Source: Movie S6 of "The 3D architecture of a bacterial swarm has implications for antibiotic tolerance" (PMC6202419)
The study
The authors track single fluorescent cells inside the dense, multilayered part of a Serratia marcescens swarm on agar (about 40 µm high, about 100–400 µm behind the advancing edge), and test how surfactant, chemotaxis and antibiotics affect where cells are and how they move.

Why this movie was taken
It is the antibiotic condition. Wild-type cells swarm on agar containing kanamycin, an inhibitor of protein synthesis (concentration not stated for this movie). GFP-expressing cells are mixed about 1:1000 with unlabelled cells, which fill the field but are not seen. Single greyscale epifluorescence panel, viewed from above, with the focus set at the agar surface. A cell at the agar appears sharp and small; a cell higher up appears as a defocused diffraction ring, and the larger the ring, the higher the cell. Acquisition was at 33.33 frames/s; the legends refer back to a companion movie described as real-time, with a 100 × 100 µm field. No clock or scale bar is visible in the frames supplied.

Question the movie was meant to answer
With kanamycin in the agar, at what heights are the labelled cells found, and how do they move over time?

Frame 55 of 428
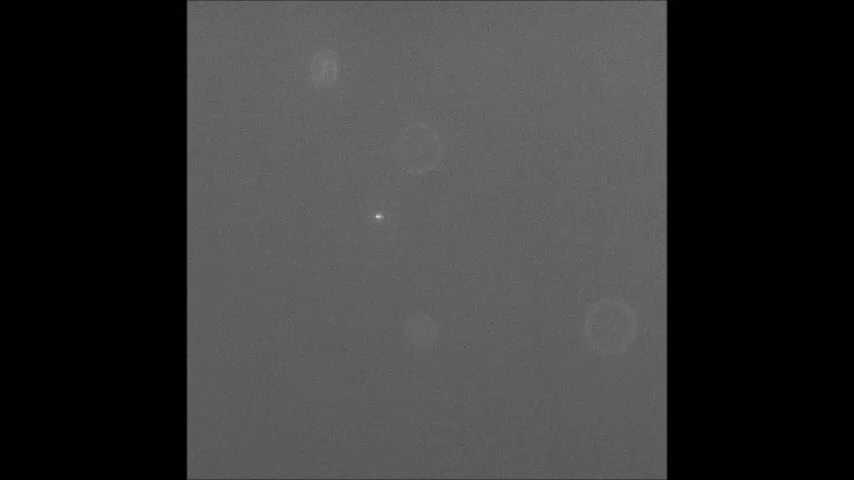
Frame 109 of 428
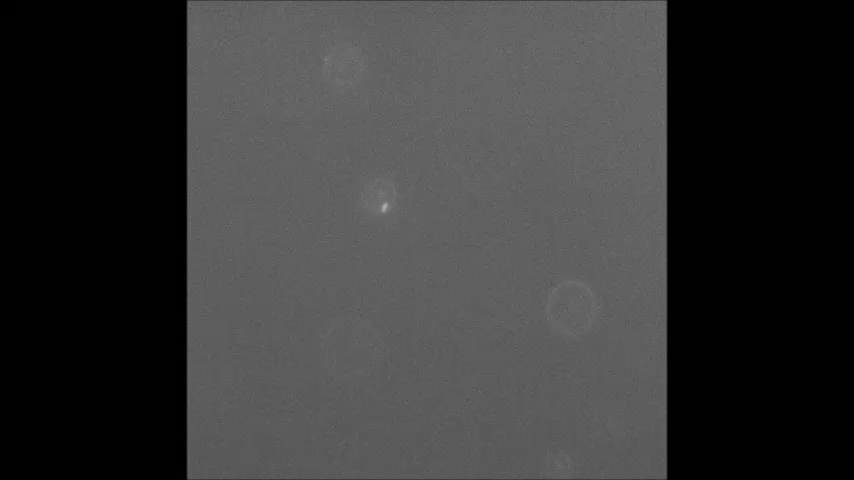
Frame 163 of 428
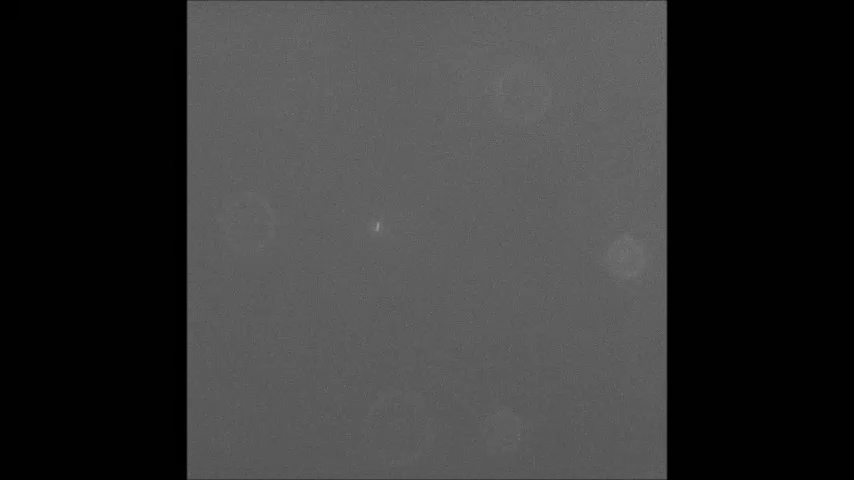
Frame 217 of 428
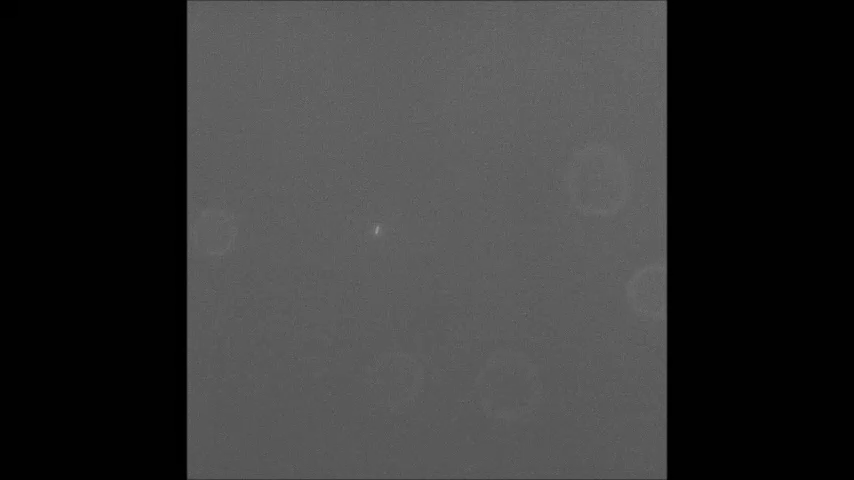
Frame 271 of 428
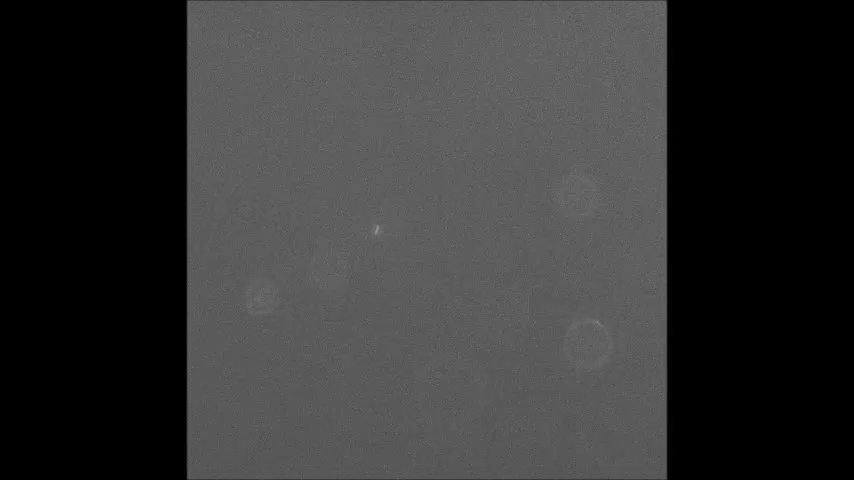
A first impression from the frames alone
The agar-level cell moves out and back along its own long axis, then stops in steps. Seen: once the cell lengthens into a rod, it shifts about 2 µm in one direction (frames 98 to 109). It then retraces that line for more than 4 µm without turning end for end (frames 110 to 147), at roughly 4 µm/s falling to about 1 µm/s if the field is 100 µm wide. It rests from about frame 159 to 184, takes one further lengthwise shift of about 0.7 µm by frame 196, and parks. The displacements lie roughly along the body axis in most sampled steps. Established: in other swarming species, flagellated cells can back up without turning the body by moving the flagellar bundle to the other pole. Inference: this may be a weakly motile cell reversing and then stalling or attaching, rather than a dead rod pushed about. A rod also drifts most easily along its length, so passive flow remains possible. The notes describe drift and turning, but not axial reversal or stepwise arrest.

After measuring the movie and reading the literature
A "barely moving" agar cell shuttles lengthwise
The one glowing bacterium lying on the kanamycin agar slides forward and back along its own length in short bursts and then parks, and the one comparable cell in a swarm without the drug does much the same, so the drug is not needed for it; whether the cell drives itself or is shoved by unseen neighbours could not be tested.

What moves this bacterium could not be tested: its flagella and unlabelled neighbours are invisible, and the movies opened contain no killed or paralysed labelled rod at the agar. What can be shown is the movement itself, in one cell per condition.

A single labelled cell lies in focus on the kanamycin agar. The authors describe it as a rare cell that "apparently survived the antibiotic but was barely moving". Tracked in all 428 frames, it moves briefly and in an ordered way. From frame 95 the rod turns toward 60° and slides 2.45 µm. At frames 110-111 it stops, then returns 1.74 µm along the same line, within 0.16 µm, without turning round, at up to 14 µm/s. Further steps follow with the body at a new angle, then a rest of about a second, a last 0.76 µm slide, and parking. The smooth slowing given by the first reader is really bursts and pauses, and the shared line is 1.7 µm long, not over 4 µm. Of 12 bursts, 11 lie within 20° of the axis, though tracking jitter is also larger along the axis.

Movie S2, the drug-free swarm, has one long-parked agar-level cell. It rests until frame 257, then makes 16 bursts, 13 within 20° of its axis, mostly out and back. So kanamycin is not needed for the behaviour, and nothing here shows that it weakens the motor.

Random drag on a rod predicts a median deviation near 27° (my calculation), against 7.5° here, which favours backing-up by a jammed live cell, at about 50%. But the evidence is divided. The nearest labelled cell moves opposite to the rod on the outward leg, yet comes closest in projection at frame 111, just as the rod reverses, and shares the rod's left-and-down direction during both large backward bursts. It lies well above the agar, so it is a weak guide either way. Shoving by aligned unseen neighbours stays at about 43%. A slight blur during the excursion also hints at lift or tilt.

The paper names the cell but does not track it: speeds and turning under kanamycin are plotted only from level 4 upward, though it reports abrupt turning near the boundary without drug. Backing up after jamming, with little body rotation, is established in E. coli swarms (PMC7326100). What remains new is a description of two Serratia cells. Scale and time are assumed from the legends. Paralysed or killed labelled rods at the agar, with labelled flagella for live ones, would decide.

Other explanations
1. Passive rod shoved by aligned unlabelled neighbours or by a passing cell group, about 43%. For: reversal coincides with the labelled neighbour's closest approach at frame 111, and the two large backward bursts share its left-and-down direction; cells in UV-passivated Serratia domains are described as caged, then agitated and dislodged by active cells (PMC6299137). Against: motion across the axis is near noise; the ring moves opposite in both x and y on the outward leg at frames 96-108; that ring is well above the agar, so it is only a weak proxy for traffic beside the rod. Not excluded.
2. Isotropic drag by overhead flow: disfavoured by the angles; ring correlations run from -0.21 to 0.49, so some coupling is not ruled out. Counted within the 43%.
3. Elastic tether recoil, about 3%: explains a fast return, but the rod rebounds and later parks about 2.7-3 µm from its start.
4. Artefact (stage shift, ring halo, motion blur), about 2%: rings move differently from one another in the same frames, the axis is as clear when parked, and frames show one continuous rod. A global-shift script failed, so stage shift is judged only from the rings.
5. Photodamage stall, about 2%: Methods say standard light stops motility within about 1 s and a milder filter was used. It could explain the stop, not the shuttling.

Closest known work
Nearest: PMC7326100 (opened in passages). E. coli swarmers without motor switching jam, stop and back up with head-to-tail change, one mode with little body rotation; on average a reversal every 2.5 s taking about 0.5 s. Same: stop, retreat along the body axis without turning. Different: flagella imaged, mutant, other species, not the floor of a thick swarm. Left as new: only the description of two labelled Serratia cells at the agar floor, one with and one without kanamycin; no new mechanism.
PMC7298715 (opened in passages): states that a motor switch makes cells reverse while swarming; includes S. marcescens tumble bias. No agar-level track.
PMC6299137 (opened in passages): passive Serratia dislodged by active swarm; supports the passive rival; no rod-axis test in the passages read.
PMC7963483 (opened in passages): B. subtilis swarm in a kanamycin gradient; jamming events of 1-2 s; cites Benisty 2015 (not opened) for immotile cells in uniform kanamycin.
PMC4598630 (opened for terms): the passages returned were references only.

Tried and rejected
A first search for reversing agar-level cells in S2 gave false tracks: left and right arcs of one ring (seen); discarded. In the same call, moving elongated detections had a median deviation of 15.7° with 60% under 20°, but they include such arcs, so this is not a usable baseline. A stricter search (48 tracks, 50 cell-seconds) flagged many reversals, but the montage shows several are U-turns with body rotation, or rings changing focus, so no baseline rate is claimed.
The parked S2 ring wanders (sd 0.9-1.1 px over the movie; about 1.2 px within frames 249-269), against about 8 px for the rod's first burst; some small S2 steps (about 2 px) are therefore less secure. The S2 axis also jumps by about 35° at the first burst, and the spot is nearly round at times.
In the main movie, flux falls by about a third around frame 134 and the spot is blurred near 107-113, suggesting tilt or slight lift; thus part of the out-and-back may not be in the plane. Not pursued. A registration script for global shift failed. Lane pushing could not be tested.

